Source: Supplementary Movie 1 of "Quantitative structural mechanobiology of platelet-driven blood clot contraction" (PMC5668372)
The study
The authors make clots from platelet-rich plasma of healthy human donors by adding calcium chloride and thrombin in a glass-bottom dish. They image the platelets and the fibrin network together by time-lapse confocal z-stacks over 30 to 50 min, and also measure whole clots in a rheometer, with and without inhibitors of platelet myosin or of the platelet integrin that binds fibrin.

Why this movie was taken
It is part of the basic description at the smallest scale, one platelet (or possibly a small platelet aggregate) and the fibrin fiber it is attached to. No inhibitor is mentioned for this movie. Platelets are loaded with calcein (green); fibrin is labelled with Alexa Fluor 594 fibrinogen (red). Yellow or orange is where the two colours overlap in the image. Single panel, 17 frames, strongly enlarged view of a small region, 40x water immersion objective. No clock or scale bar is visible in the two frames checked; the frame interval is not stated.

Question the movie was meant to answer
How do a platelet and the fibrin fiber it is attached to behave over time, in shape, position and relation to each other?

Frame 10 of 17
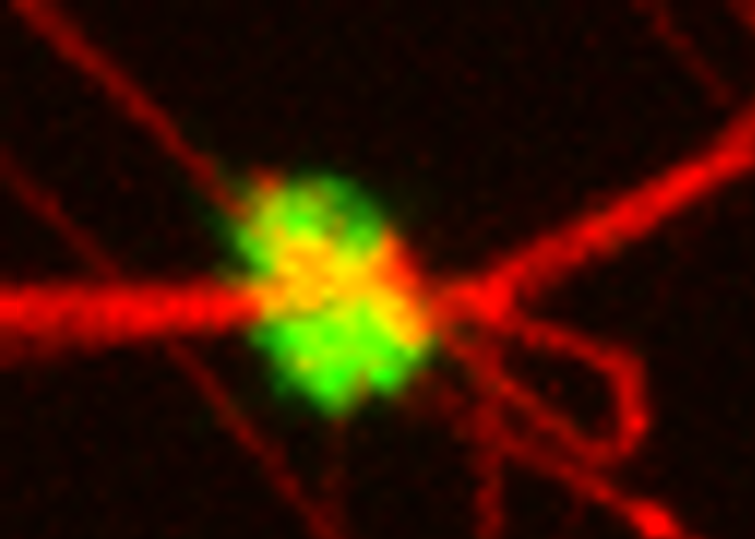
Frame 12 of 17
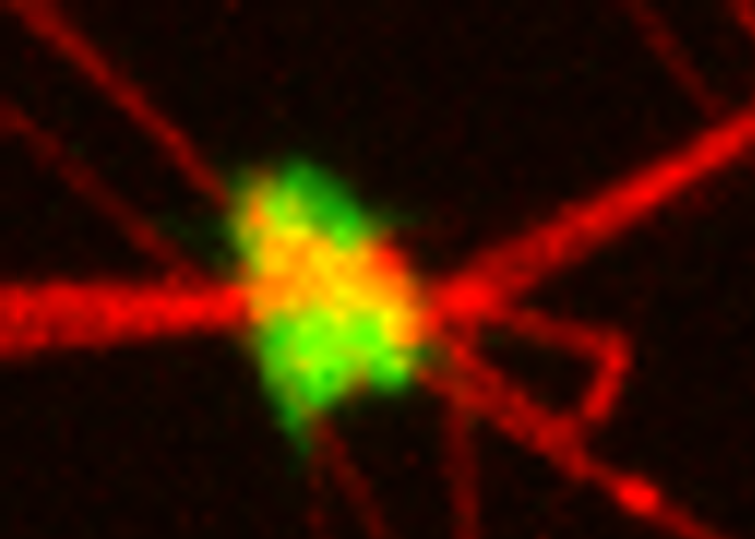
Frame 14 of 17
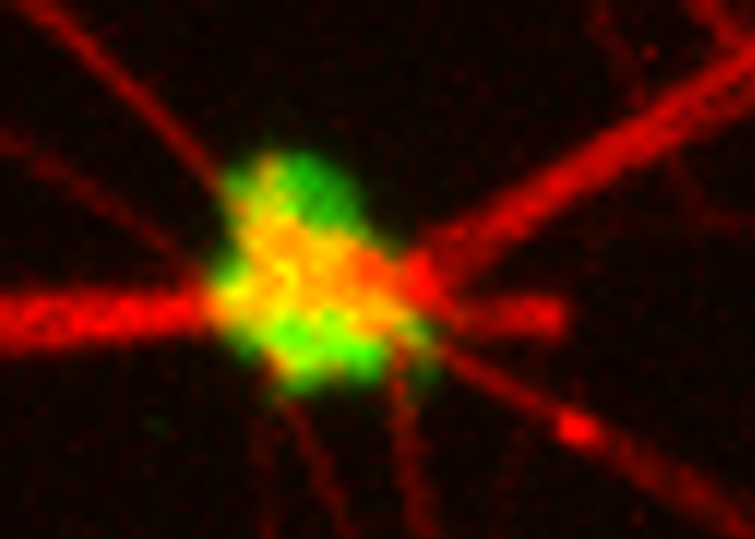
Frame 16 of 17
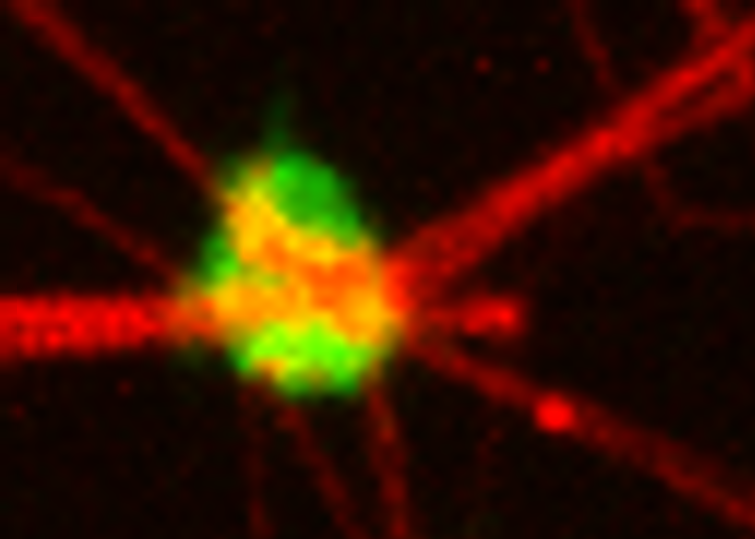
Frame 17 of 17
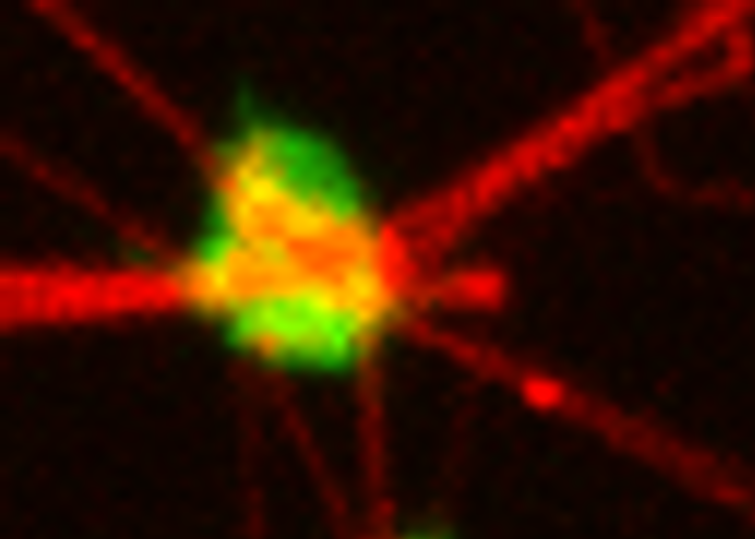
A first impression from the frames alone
A fibrin loop lets go at one end, folds into a free-ended stub and does not reopen. Seen: an angular loop with a sharp corner is present through frame 13. By frame 14 it is a short, straight, blunt stub, and the neighbouring lower branch has become a single straight strand. The distal part of the stub is its brightest part, clearest in frames 16-17. This fits the short distal arm having detached and folded back on the longer arm. Established: fibrin fibers adhere to one another, and junctions can differ in strength. Inference: platelet load broke a weak fiber-fiber contact and the freed arm then stuck to its neighbour. This would be local, irreversible remodelling by one cell, beyond simple shortening of fibers. Rotation in depth could imitate it.

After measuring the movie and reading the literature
A fibrin loop beside a platelet collapses
In one recorded event, an open loop of fibrin beside a contracting platelet became a short thick stub between two frames and stayed that way for the last four; whether one end broke free or the loop shut flat cannot be settled from this view.

What cannot be tested comes first. This is 1 event beside 1 platelet, in a view without depth. The z-stack, faster frames and inhibitor movies that could prove a release are not available, and 0 of 4 informative movies of the 5 opened repeat it.

A contracting platelet gathers the fibrin around it. Here a slack fibrin loop, open through frame 13, becomes a short stub in frame 14 and stays so to frame 17. The change is real: the brightness bottleneck between loop and lower strands is 82-108 in frames 8-13, and between stub and lower branch 26-40 afterwards. No bleaching or duplicate frames were found.

The best reading, about 40%, is that the short arm parted from the lower strand and folded onto the upper arm. The loop corner closes from about 107-113 to 80 degrees in frames 9-13. The outer stub is 30-36 px wide, against 25-28 px for either arm alone. The inner stub is close to one strand in frames 15-17 (25-30 px; synthetic strand 28). The double profile beside the lower branch becomes single (all).

Several results speak against it. Brightness does not add: the outer stub carries about what the short arm carried alone. No weakening precedes the gap by the bottleneck measure. The bead on the lower branch jumps 74 px in this step, against 9-33 px in neighbouring steps, so the moment was missed or a time step is absent. In frames 6-10 the loop looks like a continuous hairpin.

I first preferred a closed hairpin without any break, because the inner stub looked wide. A control with a synthetic single strand showed that most of that width came from neighbouring fibrin, so this falls to about 25%; frame 14 alone still fits it. An open loop seen edge-on remains about 20%: Movies 5 and 6 have apparent fiber ends that later prove continuous. An outward swing is about 15%.

Seen: collapse, gap, thick outer stub. Untested: a weak contact, sticking, permanence, and the platelet's load as the cause.

The source paper shows this platelet in Fig. 1a with the loop still open and describes kinking, crumpling and bundling; the stub is not shown. Cohesion between fibers is in a contraction model, and bundling of cleaved fibers is known from lysis. What is left as new is one ambiguous local event. The original stack at frames 13-14 would decide.

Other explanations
1. A continuous loop shuts as a flat hairpin while both arms are reeled in, nothing breaking: about 25%. For: continuity in frames 6-10, shrinking arms. Against: both arms should widen the proximal stub, and 3 of 4 frames give single-strand width or close to it (25, 26, 30 px against 28); only frame 14 (33 px) fits. This was my first choice and the contamination control weakened it.
2. Open loop turned edge-on: about 20%. For: one projected view; apparent ends in Movies 5 and 6 mislead in the same way; abrupt bead jump. Against: four frames closed, second lower strand not seen, gap to lower branch. Needs the z-stack; untested.
3. Short arm released and swung outward, in line with the remaining upper arm: about 15%. For: bright distal total equals the short arm alone; the lower branch shortened in the same step. Against: the corner was closing, and the distal stub is thicker than the short arm.
4. Display, bleaching or duplicate-frame artefact: not supported. A missing time step is not excluded.

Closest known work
Nearest opened: PMC5668372 (source, passages): same platelet, kinking, crumpling and bundling. Left as new: one loop collapsing to a stub, with possible loss of a contact.
PMC10449797 (opened in passages): contraction model in which nearby fibrin fibers form cohesion bonds and filopodia can detach. Differs: simulation; loop collapse or bond failure not in the passages read.
PMC5467299 (opened in passages): review stating that cleaved fibrin fibers often bundle into thicker fibers. Differs: plasmin lysis, no single platelet.
PMC12520524 (not opened, abstract opening): rupture of stress-localised fibrin fibers in cyclic loading; bulk.

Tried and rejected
Wide proximal stub as evidence for a double strand: mostly contamination, by the synthetic-strand control. Bright tip as proof of fold-back: the short arm was already as bright. Loosening before the gap: straight-line profile dims, bottleneck does not. Brightness sums: against fold-back if intensities add, undecided because projection and scaling are unknown. Duplicate frames and bleaching: not found. Movies 2-6: no match. Literature searches: no report of this event in open titles and abstracts.

